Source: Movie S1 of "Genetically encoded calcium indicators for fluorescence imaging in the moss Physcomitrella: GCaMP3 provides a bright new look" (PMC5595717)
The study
The authors made stable transgenic lines of the moss Physcomitrella patens expressing fluorescent calcium sensors, and tested how the sensors perform under stimuli known to trigger transient calcium changes.

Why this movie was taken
It tests the FRET sensor Yellow Cameleon 3.6 (YC3.6), driven by a maize ubiquitin promoter, in protonemal cells. Medium without NaCl (mock control) and then stepwise NaCl additions are given; labels at top left show the treatment and total NaCl. Spinning disc confocal; the matching figure images are average z-stack projections. Panels: DxDm (cyan, top middle), donor emission under donor excitation; DxAm (orange, bottom middle), acceptor emission under donor excitation; AxAm (yellow, bottom left), acceptor excited directly; DxDm and DxAm merged (top right); DxAm/DxDm ratio (grey, bottom right). More calcium means more FRET, so a higher ratio. Clock in mm:ss, 00:00 to 37:03. Scale bar 100 µm.

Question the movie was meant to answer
Do the sensor signals and the cells change after mock or NaCl additions, and if so when, where and in which channels?

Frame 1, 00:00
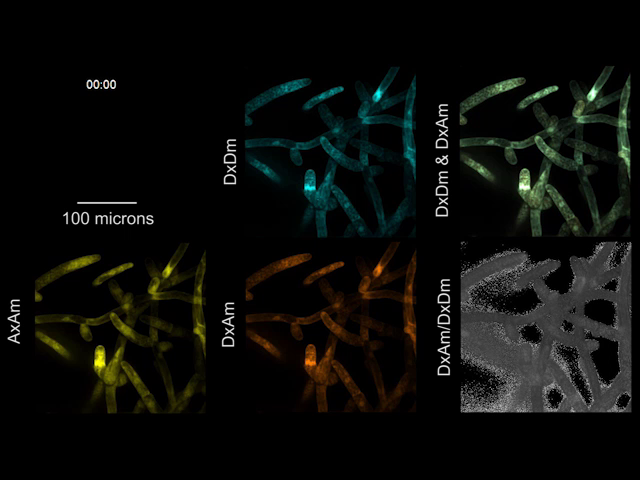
The moss protonema is at rest before any treatment: nearly all its cells hold low, even cytosolic calcium, with a uniformly dim DxAm/DxDm ratio along the filaments. One exception is the short cell at the upper branch point, whose ratio is slightly raised, so a single cell may be starting or ending a small calcium rise on its own. The speckle around the filaments is ratio noise where there is almost no sensor.

Protonemata are branching, one-cell-wide filaments that extend by tip growth at apical cells, while subapical cells bud side branches; rounded tips and short branches are visible here. Each cell is mostly vacuole and chloroplasts, so YC3.6, probably cytosolic, fills the spaces between them, giving a mottled signal. One blunt cell has an intense band at its base, bright in DxDm, DxAm and AxAm alike but not in the ratio, so it reflects more sensor or thicker cytoplasm there, not more calcium.

When calcium binds the sensor's calmodulin, it folds onto the M13 peptide and brings donor and acceptor together. A real calcium rise should therefore lower DxDm and raise DxAm while AxAm stays steady. In other plants, salt triggers calcium entry within seconds to minutes through both ionic and osmotic stress. Stepwise NaCl tests this here, the mock separates salt from the disturbance of adding liquid, and water loss could also shrink the protoplasts.

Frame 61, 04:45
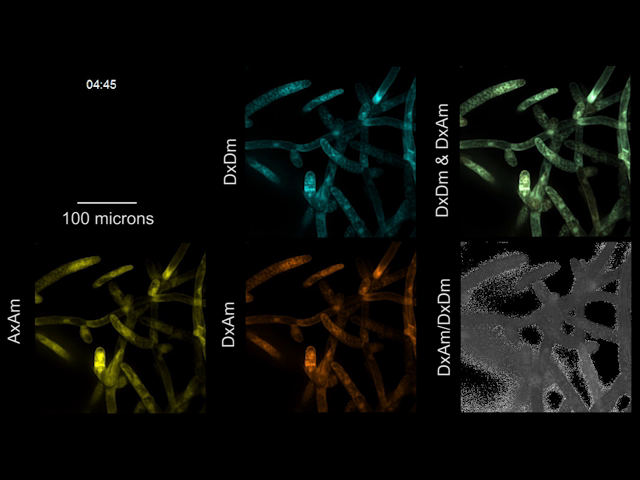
Individual protonemal cells are firing brief calcium rises on their own, since no treatment label has appeared yet. By 04:45 one subapical-looking cell in a lower filament has raised its ratio by more than half along its visible length. DxDm falls there by about a quarter and DxAm rises while AxAm stays within a few percent, as expected from FRET rather than a change in sensor amount. Earlier, a short cell near the central branch point peaked around 02:22 and was back to baseline by 03:09. A weaker rise followed at 03:09–03:34 in the upper part of the filament along the field's edge and in the blurred filament that meets it there.

Most of these rises are unsynchronised and in separate places, which argues against a common disturbance. The pair at 03:09 is different: the two stretches lie against each other, so a signal shared between them is possible, though overlap in the projection could look the same. Each cell probably opens calcium channels briefly, then pumps the ion back out or into stores; the source cannot be seen here. In other recordings, moss protonemal cells also fire spontaneous calcium waves lasting about a minute [PMC12944216]. Cell shapes stay unchanged. A salt response must therefore stand out from this activity, for instance by recruiting many cells together.

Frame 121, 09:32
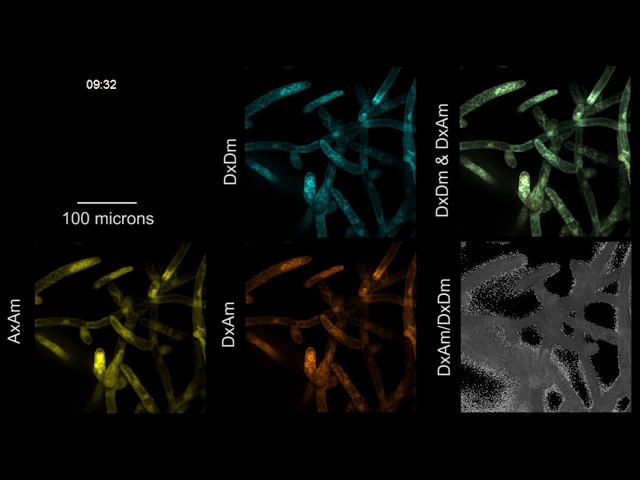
The cell that was firing at 04:45 has cleared its calcium, and other cells have fired in their turn. By 05:08 most of that lower-filament cell's rise is gone and by 05:31 its ratio matches its neighbours, so the fall took at most about 46 s. Calcium pumps and exchangers in the plasma membrane, vacuole or ER probably did this, though the frames cannot say which. The full reversal also shows that YC3.6 releases calcium and that the earlier rise was not a dying cell flooding with calcium.

After about three quiet minutes a second strong rise appears. The outer cell of the long filament brightens in ratio from its outer end at 08:43, is raised by about half along its length at 09:06 with DxDm down and AxAm steady, and by 09:32 only its inner part remains raised. Calcium has therefore swept along this cell toward the side branch, over roughly 80 µm in under a minute. The filament along the field's edge rises weakly over the same period.

No treatment label has appeared and cell outlines are unchanged, so travelling calcium rises belong to the untreated state, or to imaging itself. Tip growth is not detectable, as expected for cells that typically extend only micrometres to tens of micrometres per hour.

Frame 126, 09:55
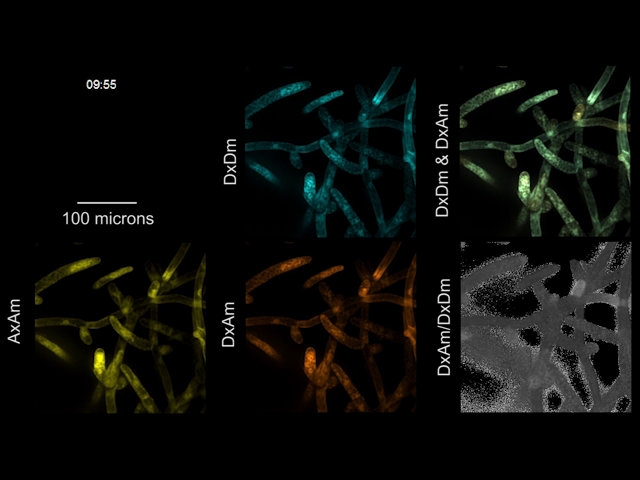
Several protonemal cells have raised cytosolic calcium together within 23 s. The short cell at the upper branch point and the far stretch of the cross-filament, which joins that branch point to the edge filament, both rise strongly, their ratios up by about 70%. The near stretch of the cross-filament rises about half as much, so calcium is graded along that filament, highest at the far side. The short side branch below the long filament rises more weakly. In the responding cells DxAm rises as DxDm falls and AxAm holds steady, so YC3.6 has bound calcium rather than become more abundant.

The places fit a continuing spread as well as a shared trigger. The edge filament was weakly raised just before, where the cross-filament meets it, and the side branch adjoins the cell whose rise had just reached it. A signal passing along joined cells through plasmodesmata or the wall is therefore possible; touch or flow from adding liquid is another explanation, but no treatment label is shown. The short cell's sharp limits suggest that each cell still sets its own response. Outlines are unchanged, so there is no sign of water loss.

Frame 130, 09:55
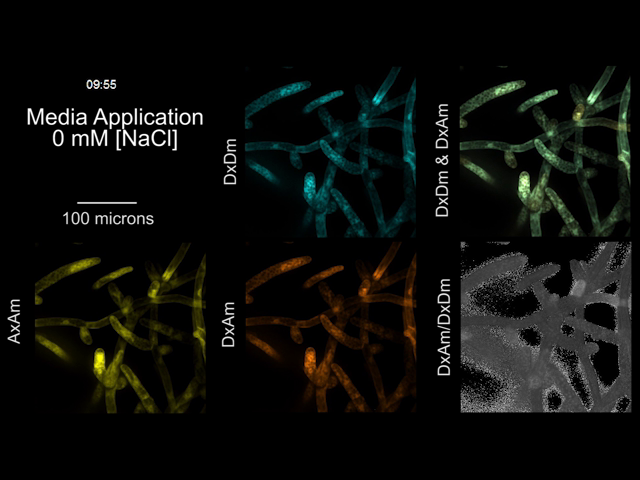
The moss itself has not changed. The clock still reads 09:55 and every cell has the same signal, so this is the same moment held while the label announces medium with 0 mM NaCl. The short cell at the upper branch point and the cross-filament still have their raised ratios, and no further cell has been recruited.

The label bears on what caused those rises. They are already present in the image on which the mock is announced, and the outer long-filament cell and edge filament had fired before it, so this episode probably began before the liquid arrived, although the label may not mark the exact second of addition.

The mock brings fluid movement, and perhaps slight mixing or cooling, but no added NaCl. If protonemal cells have mechanosensitive calcium channels that respond to this, new rises in separate places should appear in the next images, and those would set the background for judging salt.

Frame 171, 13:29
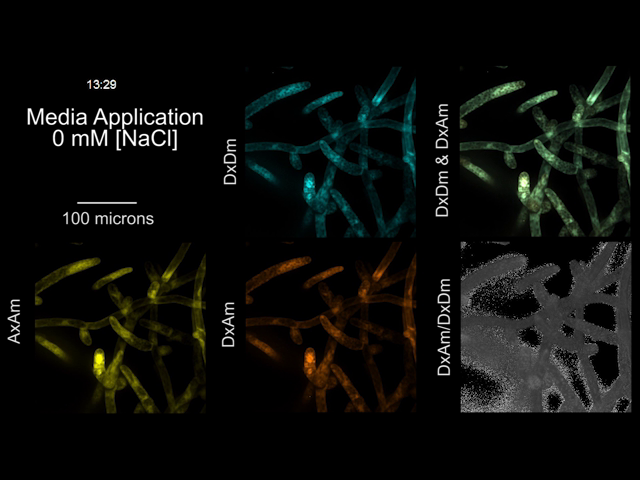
Adding salt-free medium does not produce a lasting or protonema-wide calcium response, but the rise seen at 09:55 travels on. At 10:18 the cross-filament reaches its peak, its ratio more than doubled, as the short cell at the upper branch point falls. The stretch of the long filament between the central branch point and the side branch has now joined in. By 10:43 the cross-filament is back to baseline while that stretch peaks, and by 11:06 it is nearly clear. Throughout, DxDm falls and AxAm holds steady. Each place is raised for only one or two images, so calcium is released and cleared locally as the activity moves.

The long filament's rise stops sharply near the side branch, probably at a cross-wall. Relay along this continuous filament, through plasmodesmata or the wall, is the simplest reading, perhaps meeting the signal that had come in from the outer cell. In other moss protonemata, calcium waves also pass slowly from cell to cell [PMC10434737].

At 11:55 the outer cell fires again from its outer end, a repeat of its 09:06 rise, and the protonema is quiet by 13:29. Liquid handling may have helped, but the activity resembles what came before it. AxAm and cell outlines hold steady, so neither sensor loss nor shrinkage is evident.

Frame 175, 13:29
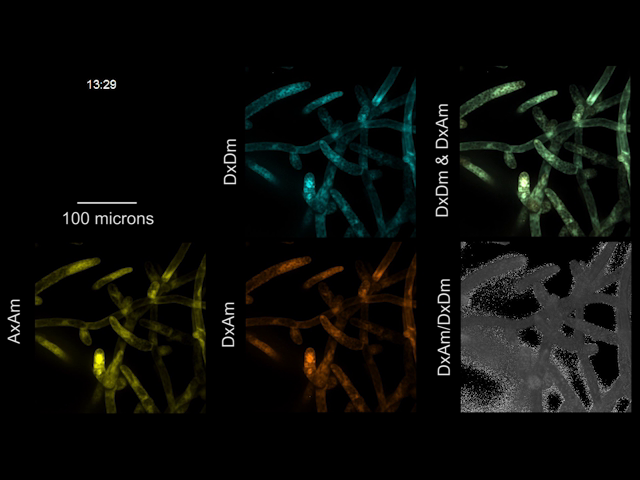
The moss has not changed: the clock still reads 13:29 and every cell carries the same YC3.6 signal, so this is the same moment held while the mock label is withdrawn. The label's disappearance does not show that the medium was removed, so the cells are probably still bathed in the added salt-free liquid.

The protonema therefore ends the labelled mock period with low, nearly even calcium. The ratio is dim along the filaments, with at most a faint local elevation in the swollen cell beneath the bright blunt cell. Whatever the liquid did mechanically, it left no sustained calcium load, and the filled-out cell outlines give no sign of lost turgor. A salt effect should now be judged against this baseline, by whether many cells rise together, stay raised longer, or shrink from their walls.

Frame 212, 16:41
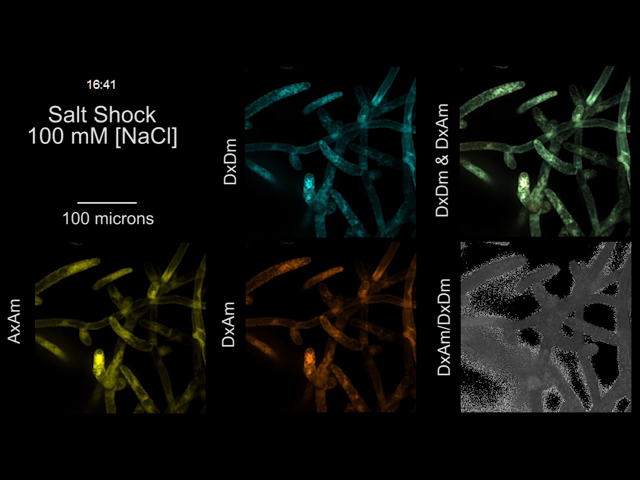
The protonema stays mostly at rest after the mock, but one cell is firing just as 100 mM NaCl is announced. From 13:29 to 15:52 only weak, local rises appear, for example in the short side cell at the central branch point around 14:00 and in the edge filament at 15:04. At 16:16 the inner stretch of the long filament rises modestly. By 16:41 the long filament's outer cell has raised its ratio by about half, with DxDm down by a quarter, DxAm up and AxAm unchanged, so YC3.6 has bound calcium.

This is the same cell that fired at 09:06 and 11:55. Its rise had already begun faintly at 16:16 and is present in the image that first carries the label, so recurring spontaneous firing explains it better than salt. Cell outlines are unchanged.

The label may mark the moment of addition, and NaCl must still mix and diffuse to the cells. At 100 mM, it would add roughly 0.2 osmol per litre outside, drawing water out and lowering turgor while sodium enters. In other plants, either stress can open calcium channels within seconds. A salt response here should recruit many cells, unlike these rises.

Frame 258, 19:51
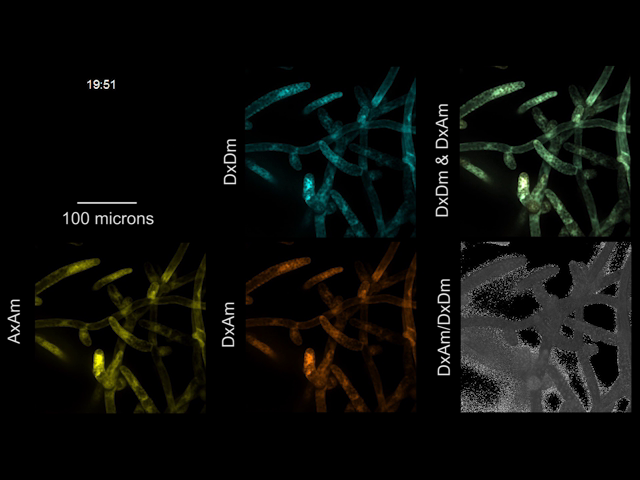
After 100 mM NaCl is announced, protonemal cells fire in ones and twos, and the protonema does not respond as a whole. The outer long-filament cell's rise sweeps inward and fades by 17:27. The blurred filament from the upper branch point toward the field's edge is raised at 17:04–17:27, then the cross-filament from 17:53 to 18:39, its ratio up by about half, with only a weak rise in the long filament beyond it. This repeats the route used around the mock.

The strongest event comes in cells that had been quiet. The short neighbour of the long round-tipped cell rises at 18:39, mostly at one end, and by 19:05 the long cell has more than doubled its ratio, while AxAm holds steady in both. Most of this is gone by 19:28 and all of it by 19:51.

These two cells have no visible connection and had not fired before, so a shared trigger such as arriving salt is plausible. However, the response came two minutes after the label and left most cells quiet, so one such event is weak evidence.

By 19:51 calcium is low and cell outlines are unchanged. Turgor may have dropped, but the protoplasts have not visibly pulled from their walls. The label's disappearance does not show that the salt was removed.

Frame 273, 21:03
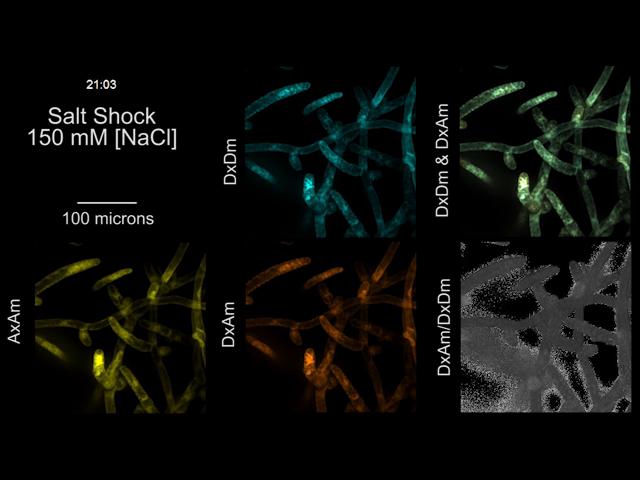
The protonema stays mostly at rest under 100 mM NaCl, with only faint, single-cell calcium activity, so this dose has not caused a sustained or shared calcium rise. Through 20:17 and 20:40 the ratio is low and nearly even along the filaments, with at most slight local elevations near the central branch point and above the swollen cell. By 21:03 the short cell at the upper branch point has a modestly raised ratio. Its merged signal shifts toward acceptor as DxDm dims, while AxAm shows no matching change, so YC3.6 there has probably bound calcium.

This cell also fired around the mock label, and its rise is already present in the image on which 150 mM is announced. Spontaneous firing is therefore at least as likely as a salt response. Cell outlines and AxAm hold steady, so any turgor loss has not visibly pulled protoplasts from their walls. The step to 150 mM adds roughly another 0.1 osmol per litre outside, and its effect must be judged from what follows.

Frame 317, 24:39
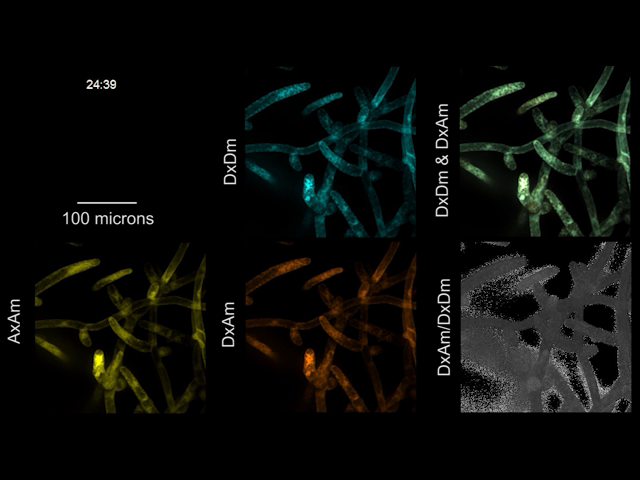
Within about 50 to 70 s of the 150 mM label, several protonemal cells raise calcium, the broadest response so far and the best candidate yet for a salt effect. At 21:29 only weak rises are present, chiefly in the short cell at the upper branch point. By 21:52 the short side cell at the central branch point, the bright blunt cell, the upper edge filament and the outer long-filament cell are raised; the last also fires without salt. By 22:15 the edge filament has nearly doubled its ratio and the small rounded stub beside the swollen cell has joined. DxDm falls and AxAm holds nearly steady, as expected when YC3.6 binds calcium. Diffuse ratio also brightens between cells, perhaps from out-of-focus cells or background, so the faintest rises are uncertain.

The response shifts from place to place. At 22:41 it is strongest in the blurred filament that meets the edge filament and has reached the lower edge. It also passes from the stub to the swollen cell and then to the stalk below, which clears last, by 23:53. Osmotic or sodium-triggered channel opening is probable, with relay along joined cells or staggered salt arrival setting the order. Calcium is cleared despite the salt label remaining.

From 24:16 to 24:39 the short neighbour of the long round-tipped cell fires alone. Outlines are unchanged, so plasmolysis is not evident.

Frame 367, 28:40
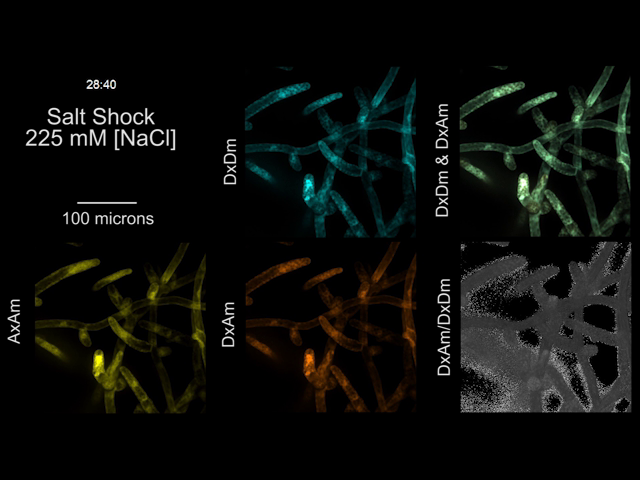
Under 150 mM NaCl the shared response does not return, but a slow sequence of calcium rises passes along one filament. The short neighbour of the long round-tipped cell, firing at 24:39, has cleared its calcium by 25:05. From 25:28 the cross-filament is slightly raised, peaking at 26:40 with its ratio up by about half. The outer cell of the long filament fires at 26:16 and its rise moves inward over the next two images. The middle stretch of the long filament follows at 27:29–27:52 and is falling at 28:15. In each, DxDm falls and DxAm rises while AxAm stays steady, so YC3.6 has bound calcium.

The same filament behaved in this way around the mock, so this is probably the recurrent activity rather than a response to salt still in the medium. Activity seems to enter the middle stretch after both its neighbours have fired, which suggests relay, though each cell's own rhythm could give the same order.

Elsewhere calcium stays low through continued exposure, which suggests that the shared response follows the change in salt or turgor and then adapts; salt delivery was not measured. Cell outlines hold steady.

As 225 mM is announced at 28:40, calcium is low everywhere. This step adds 75 mM, bringing added NaCl to about 0.45 osmol per litre, a stronger test of turgor and of shared calcium entry.

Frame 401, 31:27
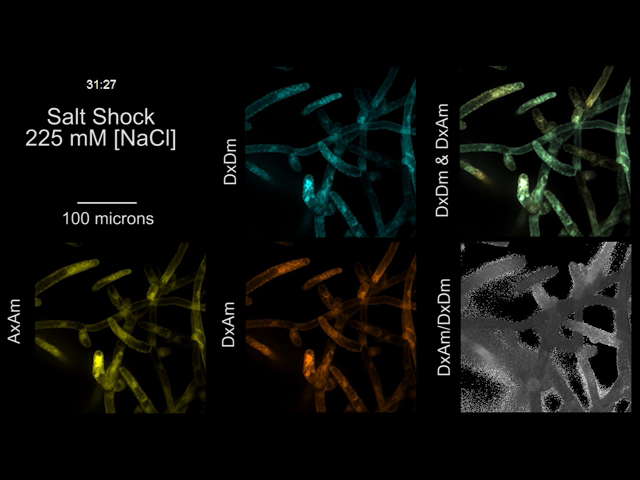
Roughly two and a half to three minutes into 225 mM NaCl, many protonemal cells raise cytosolic calcium together. This is the broadest response so far and stronger evidence for a salt effect than the 150 mM response. The protonema stays near rest through 30:38, with at most weak local changes. By 31:04 the rise has begun in the tip half of the long round-tipped cell, at the inner end of the lower cross-filament (the blurred filament below the cross-filament) and in the upper edge filament. By 31:27 the ratio has doubled in the filament rising from the upper branch point and in the short side cell at the central branch point. It is also high in the lower cross-filament, a lower filament, the long round-tipped cell and a blurred lower cell. DxDm falls by a fifth to two fifths there and AxAm holds steady, so YC3.6 has bound calcium.

Osmotic or sodium-triggered calcium entry is probable, and the delay may reflect salt mixing and diffusion. The long filament, the cross-filament, the bright blunt cell and the long cell's short neighbour stay low or nearly so. Within the long cell and the lower cross-filament the rise starts at one end and then fills the cell, while unconnected cells fire together. This favours a shared trigger with spread inside each cell. Outlines are unchanged, so plasmolysis is still not evident.

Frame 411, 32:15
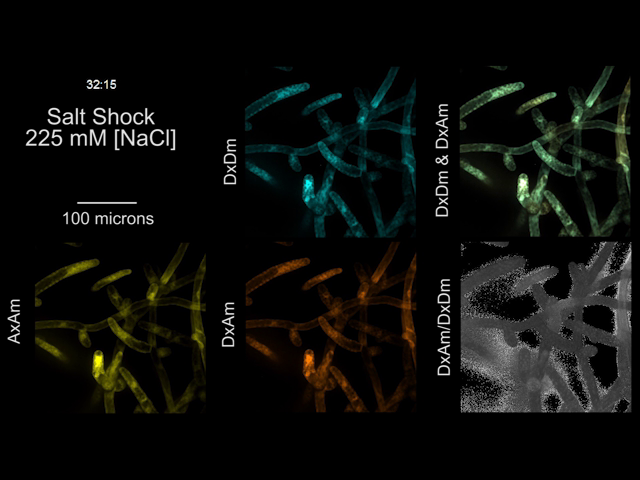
The calcium response to 225 mM NaCl is moving through the protonema: the first responders clear their calcium while other cells begin. By 31:50 the long round-tipped cell, the lower cross-filament, the lower filament and the filament rising from the upper branch point are falling, and by 32:15 they are near rest. Meanwhile the long cell's short neighbour, quiet at 31:27, rises and stays raised at 32:15, its merged signal shifting toward acceptor with AxAm steady. The edge filament doubles its ratio at 32:15, and the long filament begins to rise at its outer cell and at the inner stretch leading to the upper branch point.

The order hints at relay between joined cells. The short side cell at the central branch point dims as the region at its base rises, and the inner long filament, which crosses there, follows in the next image. A signal through plasmodesmata or the wall could do this. Separate cells also respond, so staggered salt arrival or differing delays remain possible, and overlap in the projection blurs which cells are joined.

Outlines hold, with no visible plasmolysis.

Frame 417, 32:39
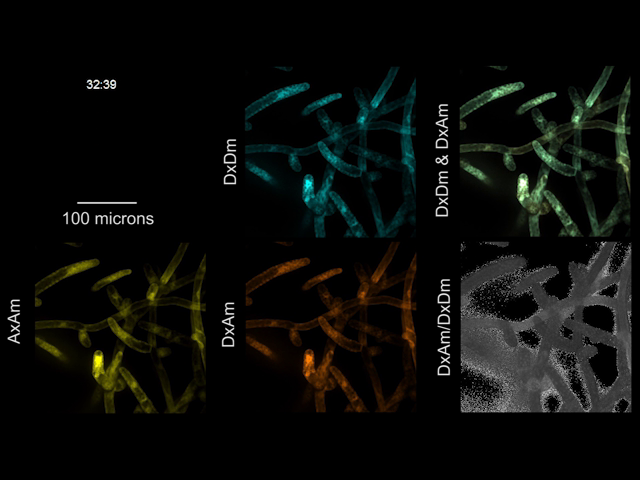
The 225 mM response has now reached the whole long filament as earlier responders recover. The long round-tipped cell's short neighbour, still raised at 32:15, has cleared its calcium by 32:39, so YC3.6 there has released calcium within about 24 s. The upper part of the edge filament is also falling, while its lower part rises.

The long filament, which stayed low at 31:27, is raised from its outer cell through to the upper branch point and on into the cross-filament. The rise is strong: the ratio is up by about 80% in the middle stretch and 75% in the near cross-filament, with DxDm down by a fifth to a third and AxAm steady. At 32:15 only its outer cell, its inner stretch and weakly the cross-filament had begun, so the activity has closed in on the middle from both sides. This is the route along which calcium rises also ran without salt. Relay through plasmodesmata or the wall is therefore likely, with salt perhaps making the whole filament fire at once.

The label has gone, which does not show that salt was removed. If salt remains, the falling calcium again suggests that the cells respond to the step in salt or turgor and then pump calcium away. Outlines still show no plasmolysis.

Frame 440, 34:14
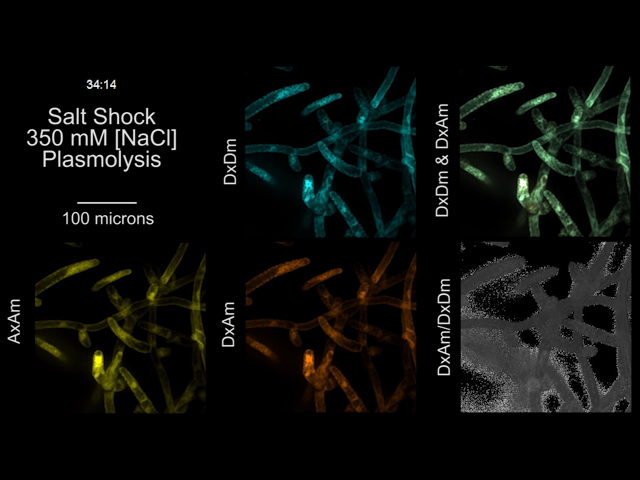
The last cells of the 225 mM response clear their calcium, so the protonema meets the next step from near rest. At 33:02 the long filament is falling but its middle is still raised by about a third; by 33:28 it is at baseline. The far stretch of the cross-filament and the blurred filament above it, both meeting the edge filament, stay raised until 33:28. The swollen cell beneath the bright blunt cell rises at 33:02 and holds to 33:28, when the stalk below it reaches its own peak, about half above rest. The swollen cell is low by 33:51 and the stalk by 34:14. In both, DxDm falls while AxAm is steady. The swollen cell and then the stalk also fired last after 150 mM, which fits relay within that branch, though overlapping cells blur the path.

The 350 mM label names plasmolysis, yet the protoplasts still fill their outlines at 34:14, so it announces an effect not yet visible. This step adds 125 mM, bringing added NaCl to about 0.7 osmol per litre. If that exceeds the cell sap's osmolarity, turgor will reach zero and the protoplasts should pull from their walls, probably with another calcium rise.

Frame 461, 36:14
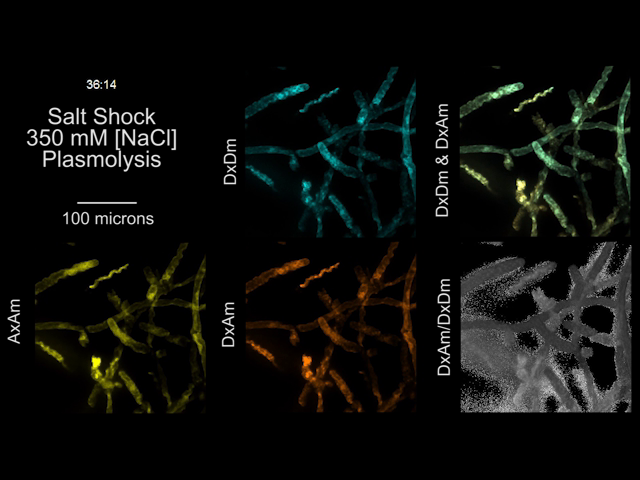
The 350 mM step has plasmolysed much of the protonema: water has left the cells faster than it could be replaced, and many protoplasts have shrunk from their walls. Through 35:51 cells keep their outlines and low calcium, with only faint local ratio rises. Within the next 23 s, the long round-tipped cell's short neighbour narrows to a wavy thread, and the bright blunt cell and its branch collapse into lumps. The waviness suggests membrane still anchored to the wall in places, although the wall itself is unseen.

The most collapsed cells have the highest ratio and shift toward acceptor. AxAm stays strong or brightens as sensor is concentrated, while DxDm is relatively weak. Calcium entry or release from stores is probable, but crowding, acidity or salt could also alter YC3.6, and shrinkage was too fast to show which came first.

The long round-tipped and curved central cells remain fuller with low ratios, probably because sap osmolarity or salt arrival differs.

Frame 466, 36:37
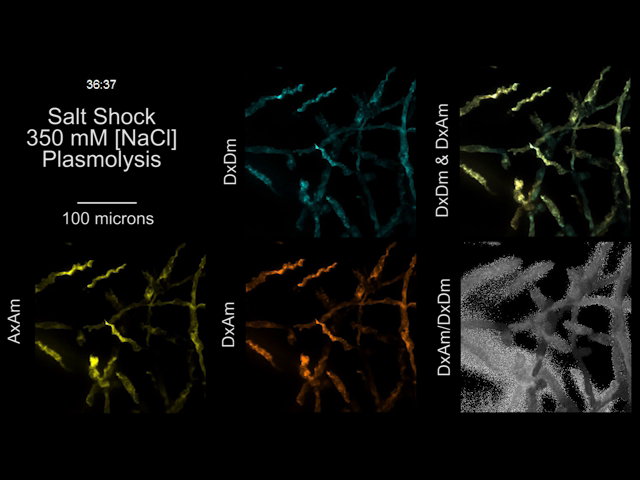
Plasmolysis has now reached the cells that were still full at 36:14. Within 23 s the long round-tipped cell and the curved central cell shrink to bright, wavy threads about half their former width, and other filaments become thin and crumpled. The contrast at 36:14 was therefore mostly one of timing, probably later salt arrival or slower water loss, rather than lasting resistance.

As these protoplasts collapse, their ratio rises by half or more and their merged signal shifts toward acceptor, so cytosolic calcium has probably increased. AxAm is concentrated in the threads, as expected when the same sensor is packed into less volume. The cross-filament responds most, with its ratio doubled. Meanwhile some earlier responders fall: the cell at the central branch point's base, the lower filament and the stalk below the swollen cell have ratios back near their earlier level, though they remain shrunken. Shrinkage alone therefore does not fix the ratio high.

However, AxAm in those cells has dropped by about half, which calcium release from YC3.6 should not cause. Their falling ratio may thus reflect damage to the acceptor signal, for instance by acidification, or sensor loss, as well as calcium clearance. The broad ratio outlines include faint surrounding signal and do not show full protoplasts.

